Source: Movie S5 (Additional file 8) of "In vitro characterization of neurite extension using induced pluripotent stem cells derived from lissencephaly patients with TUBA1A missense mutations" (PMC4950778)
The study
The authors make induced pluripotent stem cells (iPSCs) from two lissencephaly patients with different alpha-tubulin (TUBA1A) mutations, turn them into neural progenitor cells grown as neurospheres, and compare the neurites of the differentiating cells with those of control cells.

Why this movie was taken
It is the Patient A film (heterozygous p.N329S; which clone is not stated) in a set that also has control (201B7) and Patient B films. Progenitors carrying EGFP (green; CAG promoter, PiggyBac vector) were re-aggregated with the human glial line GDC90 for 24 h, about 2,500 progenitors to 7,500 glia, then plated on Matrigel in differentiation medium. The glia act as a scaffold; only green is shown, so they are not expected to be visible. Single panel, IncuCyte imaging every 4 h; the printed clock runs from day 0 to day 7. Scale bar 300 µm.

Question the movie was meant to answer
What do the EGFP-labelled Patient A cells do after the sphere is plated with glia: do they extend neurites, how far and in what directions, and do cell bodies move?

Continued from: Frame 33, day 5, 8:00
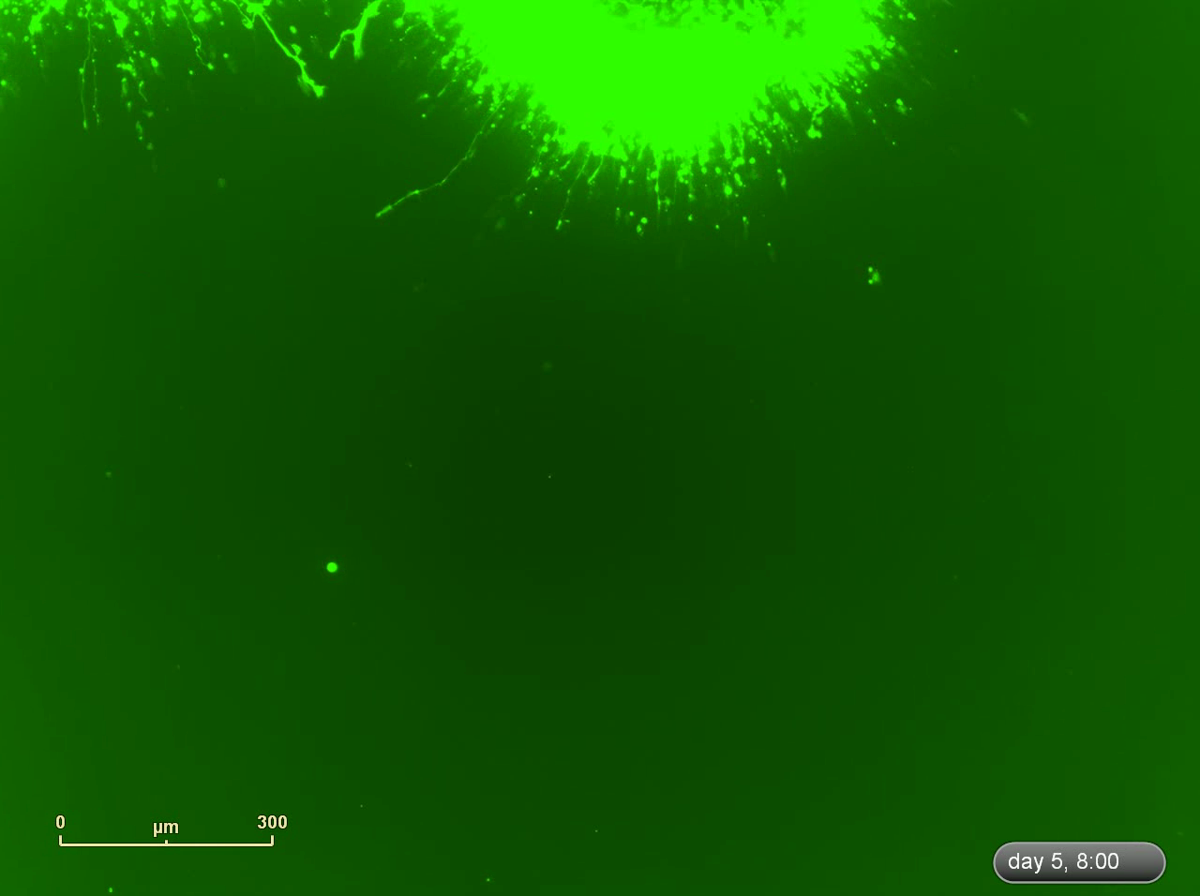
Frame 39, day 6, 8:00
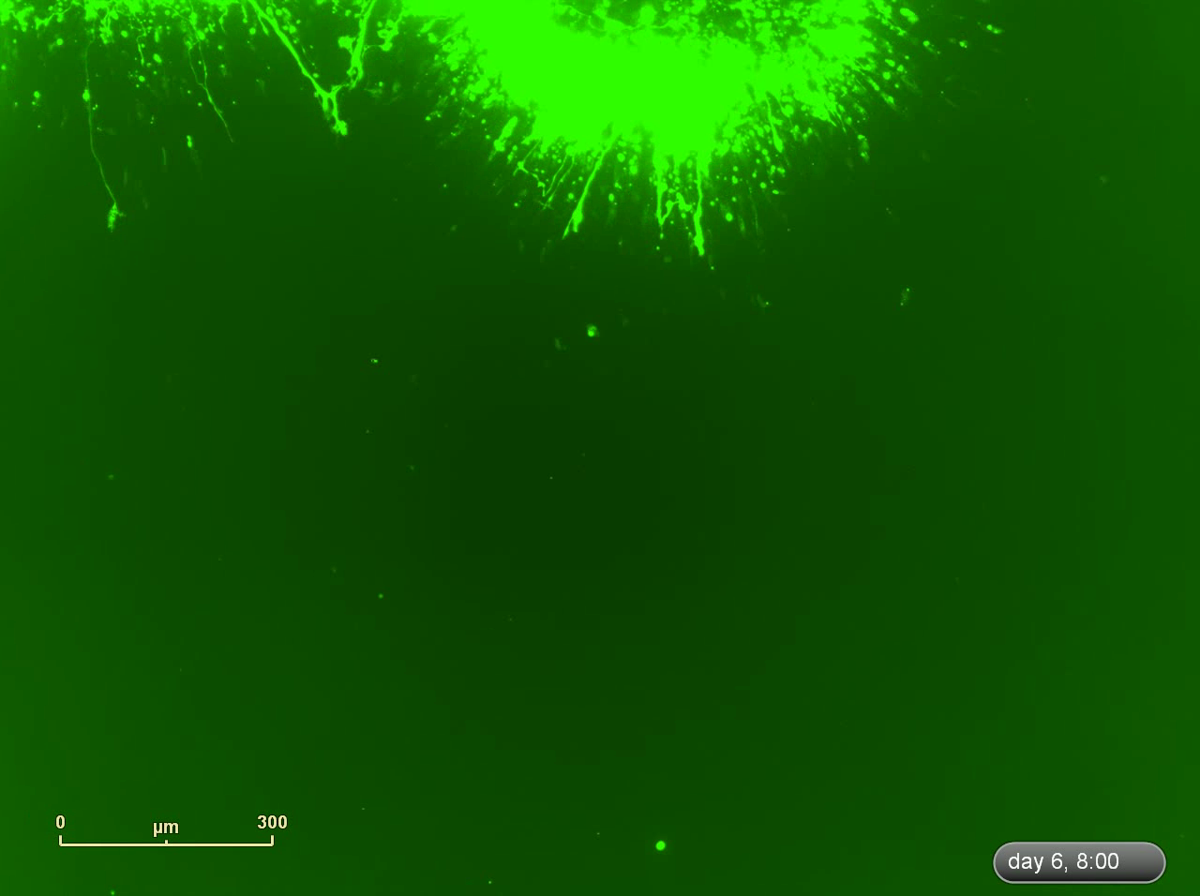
The patient's differentiating cells are building thicker processes and now, more convincingly, releasing bodies outward, while the dense margin barely advances. Several front processes are probably bundles: one gains about 65 µm between day 5, 16:00 and day 6, 4:00, then draws back; another advances about 50 µm, becomes lobed at its tip by day 6, 0:00, and shortens as its neighbour lengthens. Gaps in the interior widen to about a quarter of it, most of the change appearing at 20:00, when the image also sharpens, so the sphere is thinning but the pace is uncertain.

The bent neurite breaks into a row of beads by 16:00, suggesting degeneration. On the far flank a thin neurite grows to over 200 µm at about 6 µm per hour, so the mixed tubulin pool still supports elongation. The two thick flank processes touch only intermittently: a bridge is present at 16:00, thins at 20:00, is absent at day 6, 0:00 and 4:00, and is back at 8:00. The process from the neighbouring mass keeps its own tip beyond the contact, which lengthens and then shortens. Making and breaking of contact fits weak adhesion opposed by tension, with no sign of fusion.

A body leaving the front moves about 140 µm outward in 16 h, with a fainter companion beside it. Migration is likely, though hidden glia could carry both. The earlier detached body fades after about 50 µm, perhaps dying.

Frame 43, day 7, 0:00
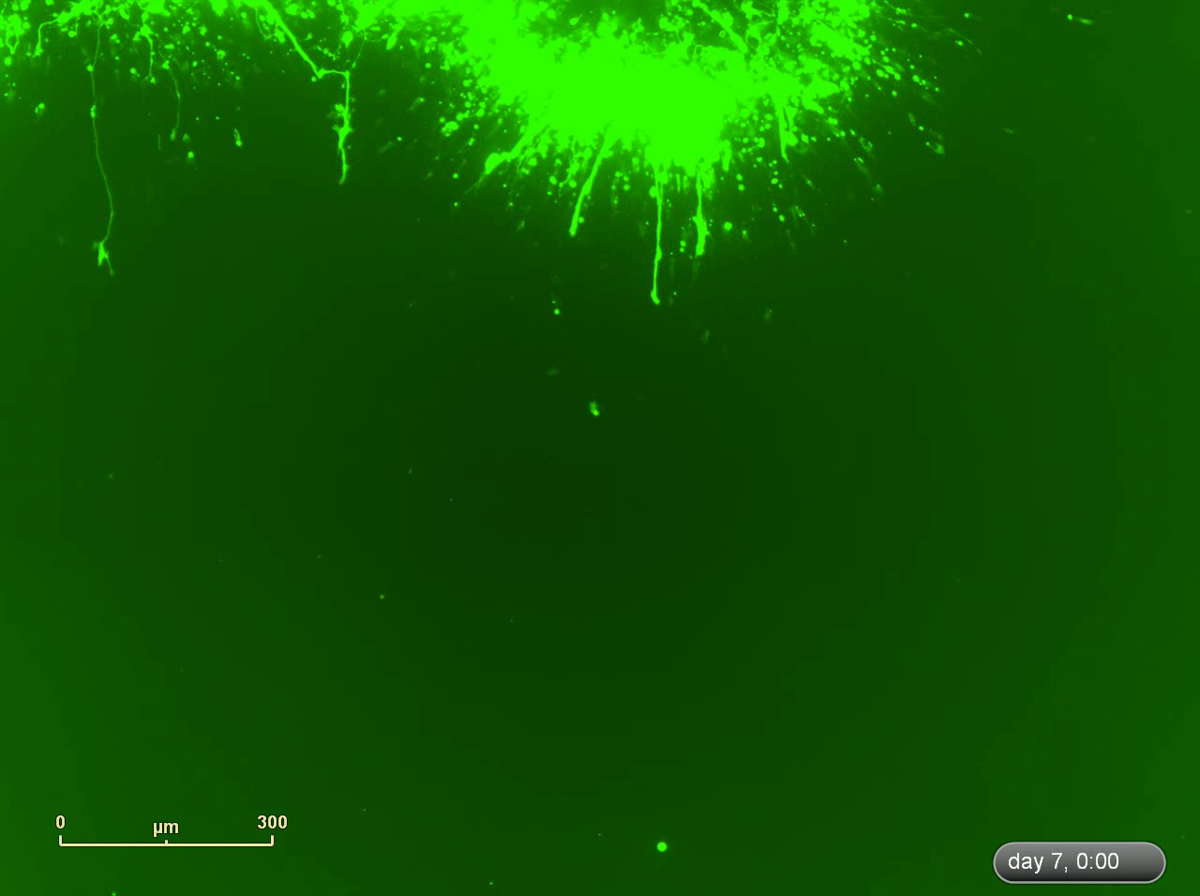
At day 7 the patient's differentiating cells are still elongating neurites selectively: the dense margin gains only about 20 µm, while one front process grows about 100 µm in 16 h. Its advance quickens from a few micrometres to about 50 µm in the last 4 h, roughly 12 µm per hour, as if its growth cone had escaped a pause. Its thick neighbour holds its length, and another front process extends about 30 µm, then withdraws. The thin far-flank neurite adds about 50 µm and ends in a branched tip, so the mixed tubulin pool still supports long shafts. Behind the front, the sphere's interior is now an open mesh of cells and processes.

The two thick flank processes come apart at day 6, 12:00 and rejoin firmly at 16:00. By day 7 the bridge to the sphere's flank is a thin, beaded thread, while the neighbouring mass's process turns sharply at the contact and runs on for about 150 µm. The contact now lies about 30 µm nearer the labelled masses, but because it broke in between, renewed attachment under tension explains this better than steady zippering. In mouse olfactory explants, axon adhesion and tension compete in just this way (PMC5478281).

The leading detached body moves about 110 µm outward, mostly before 16:00, then nearly stops. Its companion first slips back, then advances after 16:00; such independent timing favours separate migration over shared carriage by glia, though drift remains possible. This film alone cannot show a deficit.

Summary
Progenitors carrying TUBA1A p.N329S leave a glia-supported sphere by spreading, extending neurites and, probably, migrating. Adhesion and actin presumably drive growth-cone advance while microtubules support the shafts; neither is labelled. At day 0 the labelled cells form a compact dome without visible neurites. By day 1 the margin has spread about 50 µm and bears short, unstable processes; by day 2 some last at least 12 h and reach 60–80 µm. Day 3 brings neurites of 170–180 µm, growing in bouts of up to about 15 µm per hour. From late day 3 to day 5 three long neurites in turn become beaded and disappear, while others replace them. The dense margin slows to roughly 10 µm per day after day 4 and the sphere's interior opens into a mesh. By days 6–7 thick processes, probably bundles, form and one thin flank neurite exceeds 250 µm. Detached bodies move outward intermittently; some later fade. The mixed tubulin pool therefore permits long neurites, though many are not maintained.

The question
Yes, Patient A cells extend neurites, mostly radially into open substrate, with some oblique, bent or touching others. Lengths rise from 60–80 µm (day 2) to 170–180 µm (day 3), about 190 µm at the front (day 4) and over 250 µm on the flank (day 7). Cell bodies probably move: one travelled about 145 µm by day 5, 8:00, and another lies roughly 340 µm beyond the margin at day 7. Without nuclear or lineage labels, migration, drift and carriage by hidden glia cannot be fully separated. In the control film of the same set, neurites reach about 250 µm at day 3, 500 µm at day 4 and over 700 µm at day 7, and are more numerous. Outgrowth here is thus shorter and sparser, but the control field holds several times more labelled cells and each condition is one film, so a mutation-caused deficit is suggested, not shown.

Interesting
1. Two thick processes from neighbouring labelled masses touch, part and touch again at least twice between day 5, 16:00 and day 7, ending joined by a beaded thread at a sharp bend. Adhesion opposed by tension could explain this, as in axon zippering and unzippering (PMC5478281). I am confident of the intermittent contact, less of its cause. Frequent imaging with two differently labelled progenitor pools, plus blocking NCAM or L1, would test it.

2. Three long neurites become beaded before they are lost (late day 3, day 5, 0:00 and day 5, 16:00). Microtubule loss or local degeneration is possible, as is phototoxicity; confidence in a cause is low to moderate. A live microtubule label, calcium and death reporters, reduced illumination and mutation-corrected isogenic cells could distinguish these.

3. The saturated mass shows lasting dark patches from about day 4, 20:00, covering roughly a seventh of the interior by day 5, 8:00 and over a quarter by day 7, while spots outside about double from day 4. Cells may be dispersing, dying or interleaving with unlabelled glia; some of the change at day 5, 20:00 may be focus. I am confident of the patchiness, not its cause. Nuclear and glial labels with a caspase reporter would tell.

